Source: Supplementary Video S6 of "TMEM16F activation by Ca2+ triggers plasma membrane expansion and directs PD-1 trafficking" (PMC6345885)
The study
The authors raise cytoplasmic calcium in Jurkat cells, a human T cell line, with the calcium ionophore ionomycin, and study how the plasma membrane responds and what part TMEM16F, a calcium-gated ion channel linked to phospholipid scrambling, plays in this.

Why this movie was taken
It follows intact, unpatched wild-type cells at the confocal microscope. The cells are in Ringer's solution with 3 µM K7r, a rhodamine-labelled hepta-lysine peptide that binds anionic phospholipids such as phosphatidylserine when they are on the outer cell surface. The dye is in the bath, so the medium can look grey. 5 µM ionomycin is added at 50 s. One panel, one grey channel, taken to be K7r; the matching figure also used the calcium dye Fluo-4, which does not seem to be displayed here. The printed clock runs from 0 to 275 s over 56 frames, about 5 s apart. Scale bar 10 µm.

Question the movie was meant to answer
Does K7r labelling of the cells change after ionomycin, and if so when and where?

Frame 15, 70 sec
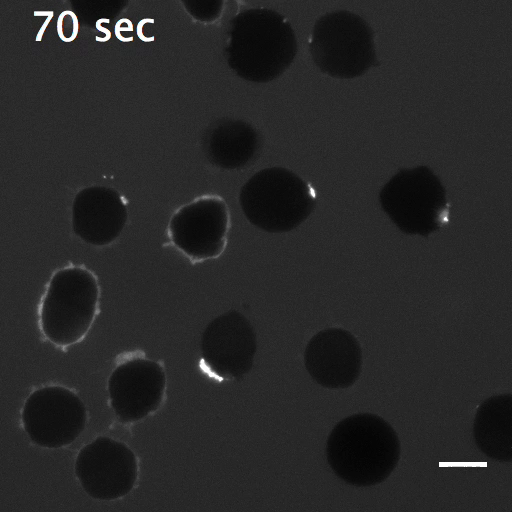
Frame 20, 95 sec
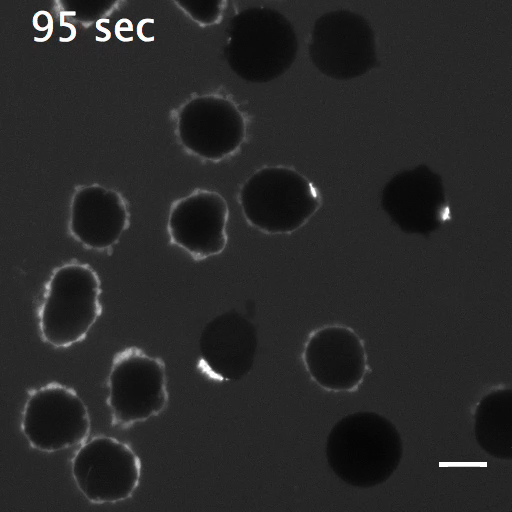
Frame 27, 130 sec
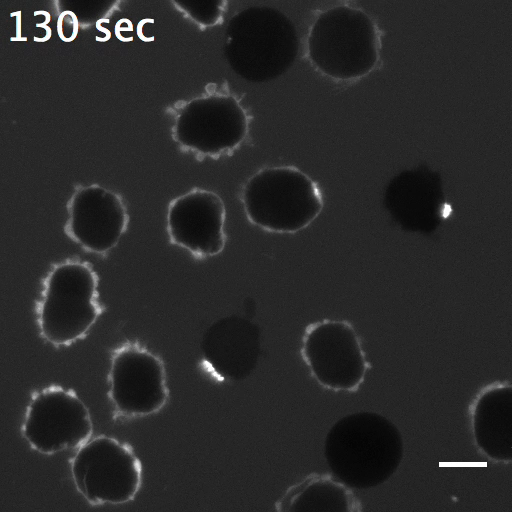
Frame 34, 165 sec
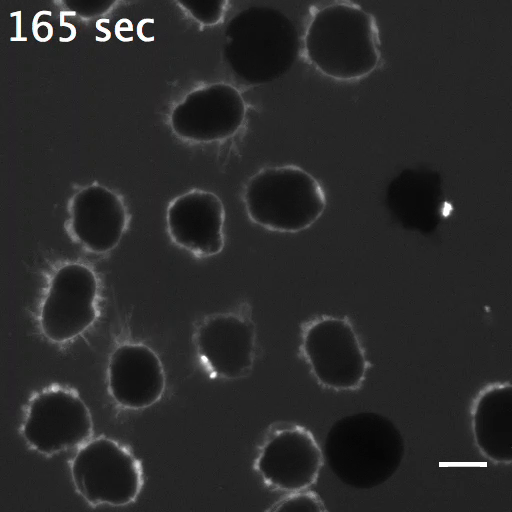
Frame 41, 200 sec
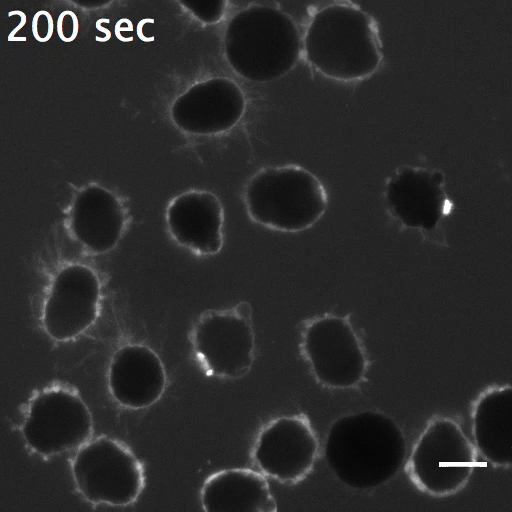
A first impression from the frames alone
Two late cells deform at about the time early cells start to label, yet expose anionic lipid 75-130 s later. Seen: from about 55-75 s the spotted cell becomes knobby and scalloped and the crescent cell becomes more pointed and polygonal. By 95 s the crescent cell has a K7r-free protrusion. Their rims form only at 145-155 s (crescent) and 180-190 s (spotted). The two smooth round cells show neither change until about 195-210 s. Inference: late cells may be of two kinds. In one, calcium reaches the cortex early but scrambling is delayed. In the other, the whole response, perhaps calcium entry itself, is delayed. This would put part of the delay downstream of calcium, which the notes left open. Caveats: both deforming cells were somewhat ragged at 0 s, and focus shifted around the addition.

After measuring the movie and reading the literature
Focus jump mimics early deformation in late-responding cells
Two slow-responding T cells seem to change shape as soon as ionomycin is added, but all five late cells change outline in the same few frames while bright marks fade out and come back, so most of the early change is a focus shift; whether a small real change precedes lipid exposure remains open.

Do two late-labelling Jurkat cells reshape when ionomycin arrives, long before they expose anionic lipid? That would place part of the delay after calcium entry. The decisive tests, calcium in the same cells and a vehicle control, cannot be run on this material.

The labelling times hold. Seven cells gain a K7r rim at 60-85 s; five are late, among them the crescent cell at 150 s, the spotted cell at 185 s and two smooth round cells at 195 and 200 s.

The early shape change mostly does not hold. In frames 12-14 all five late cells change outline area, four by -7% to -20% and the spotted cell by +15%, and all then move back part or all of the way. Bright patches present before addition act as focus markers. The spotted cell's patch falls from 127 bright pixels to 32 while blurring, and recovers to 128 by 135 s; the middle oval cell's goes 62, 40, 63. The crescent's patch does not dip, so two of three agree. The crescent's label-free protrusion was there at 50 s, gone at 60 s, and back by 90 s. A temporary change of optical section fits; that adding warmed ionomycin caused it is inferred.

Some evidence points the other way. The spotted cell's outline never returns: its size-matched difference from 50 s grows from 5% to 13% by 180 s. The crescent's step of 8% exceeds its earlier scatter of 3-6%. Clear roughening leads each rim by about 15-25 s, which could simply be membrane expansion starting while label is below detection.

Video S1, with membrane dyed throughout, is the only other usable movie. Its three late cells respond at 115, 130 and 255 s, after ionomycin at 30 s. In two, thin spikes become distinct by eye from 40-60 s; the third stays smooth, then grows one bleb by 145-160 s. However, compression sharpens over the same frames, and the recentred outline measure is flat for one of the first two and erratic for the other. This is a hint, not a repeat.

The paper reports the population delay and protrusions before shedding, but no per-cell comparison in the passages read; Fig. 3A shows calcium only at 0 and 400 s. The nearest opened paper shows Annexin-V lagging TMEM16F current by 3 min in HEK cells.

Two classes of late cell are not supported: two cells each, already different at the start, with intermediates. A focus-locked recording with Fluo-4, K7r and a membrane dye would settle the rest.

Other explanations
1. Early cortical response with delayed scrambling (first reader). For: the spotted outline departs steadily from about 95 s to its rim at 185 s, in 1 of 2 named cells; the crescent roughens 15-25 s before its rim; in S1, 2 of 3 late cells (115 and 130 s onset) show finer spikes from about 40-60 s, 10-30 s after ionomycin, and the third a local bleb by 145-160 s before its 255 s rise. Against: S1 body roughness of those two cells barely moves before onset (3.2 to 3.5; 2.2 to 1.8 up to 90 s, with one 5.8 value at 95-110 s that reverts to 1.9); S1 compression sharpens over the same frames (gradient 1.8 to 2.5); ruffles move before addition too; calcium unseen. About 20%.

2. Real volume change from the warm bolus. For: 4 of 5 late cells lose area. Against: 1 of 5 gains 15%, and 2 of 3 patches blur and recover. About 8%.

3. Two classes of late cell. Against: the right-top and top round cells also roughen, and n is 2 per class. Below 5%.

4. Interior brightening as Fluo-4 bleed-through showing early calcium. All cells with readable values rise 1.7-4.4 grey levels by 65 s, but bath level and focus change together and multi-dye imaging was sequential. Not usable.

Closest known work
PMC4477620 (opened by passages), nearest: in HEK cells expressing ANO6/TMEM16F, Annexin-V reaches half maximum 3 min after the ionic current, and binding varies between cells. Same: lipid label lags a calcium-driven event, with scatter. Differs: overexpression, Annexin V, no outline measure in the passages read.

PMC6478717 (opened by passages): per-cell Annexin-V half-times after 5 uM ionomycin, every 5 s. Same: per-cell timing. Differs: HEK cells, no shape measure in the passages read.

PMC6345885 (source, opened by passages): same movie, population delay and protrusions before shedding.

PMC5459805 (not opened; abstract opening): platelet ballooning following peak calcium.

Left as new: only the unproven possibility that late Jurkat cells remodel their surface before labelling.

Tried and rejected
Segmentations in checks used seeds about 35 px too low; replaced by a check. Frames 1-6 of S6 are smoothed by compression, so frames 7-11 were the baseline. A first S1 roughness measure rose before onset in all 3 late cells (2.3 to 3.4, 4.9 to 12.6, 5.5 to 8.3) but used brightest-point radii and off-centre seeds; a recentred measure did not confirm it for the 115 s cell, was erratic for the 130 s cell, and for the 255 s cell rose from 1.9 to 3.2 at 95-110 s, beside a brightening neighbour. It also failed (values 8-17) on some early S1 cells, so it is weak evidence either way. Interior brightness as a calcium proxy was rejected as confounded. S9 and S10 show PD-1 after ionomycin and cannot test it.

